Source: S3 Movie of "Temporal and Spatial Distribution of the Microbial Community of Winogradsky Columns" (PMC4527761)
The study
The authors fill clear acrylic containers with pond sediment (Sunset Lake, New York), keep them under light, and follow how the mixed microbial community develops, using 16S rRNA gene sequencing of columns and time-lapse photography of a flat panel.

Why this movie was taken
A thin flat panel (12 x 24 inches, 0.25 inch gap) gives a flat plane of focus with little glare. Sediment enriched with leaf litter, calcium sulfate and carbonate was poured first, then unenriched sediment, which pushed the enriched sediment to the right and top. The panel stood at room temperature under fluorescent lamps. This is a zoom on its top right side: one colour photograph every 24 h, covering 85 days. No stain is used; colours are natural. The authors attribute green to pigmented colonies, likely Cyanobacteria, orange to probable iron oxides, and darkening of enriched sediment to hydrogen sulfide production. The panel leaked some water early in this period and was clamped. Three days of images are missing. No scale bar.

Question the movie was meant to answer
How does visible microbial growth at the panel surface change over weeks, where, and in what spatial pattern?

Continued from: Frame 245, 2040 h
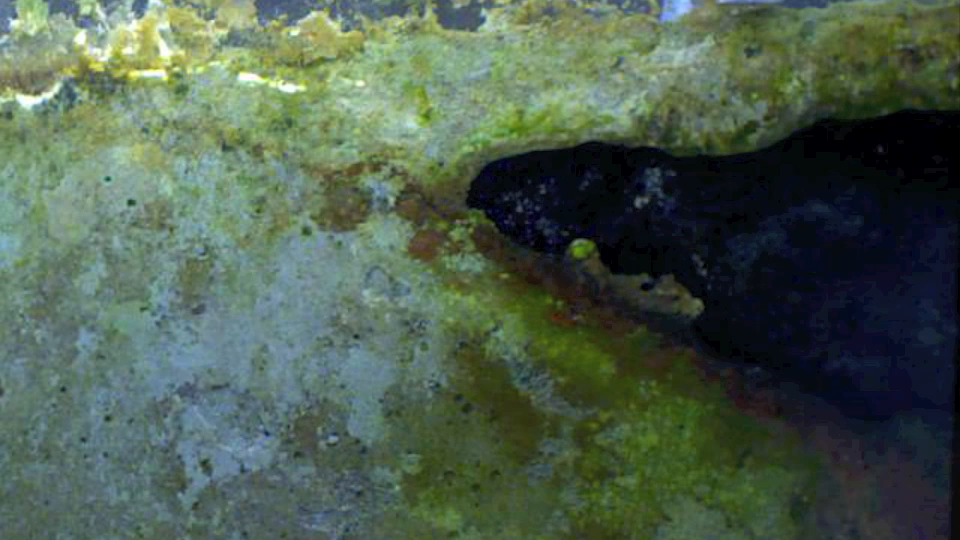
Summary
The panel holds a mixed sediment community layered by opposing gradients. Light favours phototrophs, likely cyanobacteria, at the wall, while buried litter and sulfate probably feed sulfate reducers, whose sulfide blackens iron-bearing sediment. Rust marks where ferrous iron probably meets oxidants.

At 0 h these zones were already established. By 42 h the water surface had dropped and fine cracks spread; at 67 h, as clamps appeared and water returned in the whole-panel movie, the black zone broke into flecks. It then retreated from its tip and upper margin by 201–343 h and shrank to faint patches by 870 h, suggesting that oxidants outpaced a declining sulfide supply. Phototrophs spread over the rim and later the cleared wedge, and a second rust arm formed by 736 h. Blackening returned from about 1003 h, at first compatible with either new iron sulfide or small voids; by 1438 h its smooth, concave edges looked more like cavities. These merged by 1622 h. By 2040 h the original rust band was narrower, with green growth along and over its lower side.

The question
The movie answers this partly. Visible growth changed over days to weeks as a shifting patchwork, not a uniform spread. Green cover advanced through the rim and pale patches by 343 h, occupied the cleared wedge by 1145 h, and became concentrated below the rust band by 1438–2040 h. The old upper-left colony and much unenriched sediment lost pigment. The pattern followed the slanting sediment boundary, with patchy gain and loss superimposed. The sulfide-to-rust succession is clearest from 0 to 870 h. Some abrupt changes are not growth: the leak and clamping by 67 h, and a rise in water level at 1196 h that stripped film from the wall above the sediment. The missing photographs fall just before 1262 h, so the apparent jump there took about four days. Colour cannot identify organisms or measure biomass, only the wall surface is visible, and late hollowing confounds rates and causes.

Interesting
First, a new rust arm formed where the black zone had retreated. It could record iron released from sulfide and reoxidized near photosynthetic oxygen. Confidence is moderate; oxygen, sulfide and ferrous-iron microprofiles under light and dark, with mineral spectroscopy, would test this, and a sealed replicate would isolate the effects of the leak and refilling.

Second, the wedge hollowed out, and its bridge of film and sediment perforated before failing by 1622 h. Litter decay or trapped gas could undermine sediment held together by biofilm. I am fairly confident of cavities by 1438 h, less of when they began or why; side imaging, gas analysis and panels with sterilized or litter-free sediment would separate biological from mechanical causes.

Third, wall film lifted and relaxed repeatedly: a creased sheet below the rust band spread from 393 h and shrank within one photograph at 644 h, and others swelled and flattened between 1689 and 2040 h. Flexible mats may lift on gas and reseal, a moderately supported reading. Pale specks also accumulated in the hollow from about 1664 h, but whether they are colonists is uncertain. Hourly imaging would test the first idea, and microscopy, sequencing and mineral analysis the second.

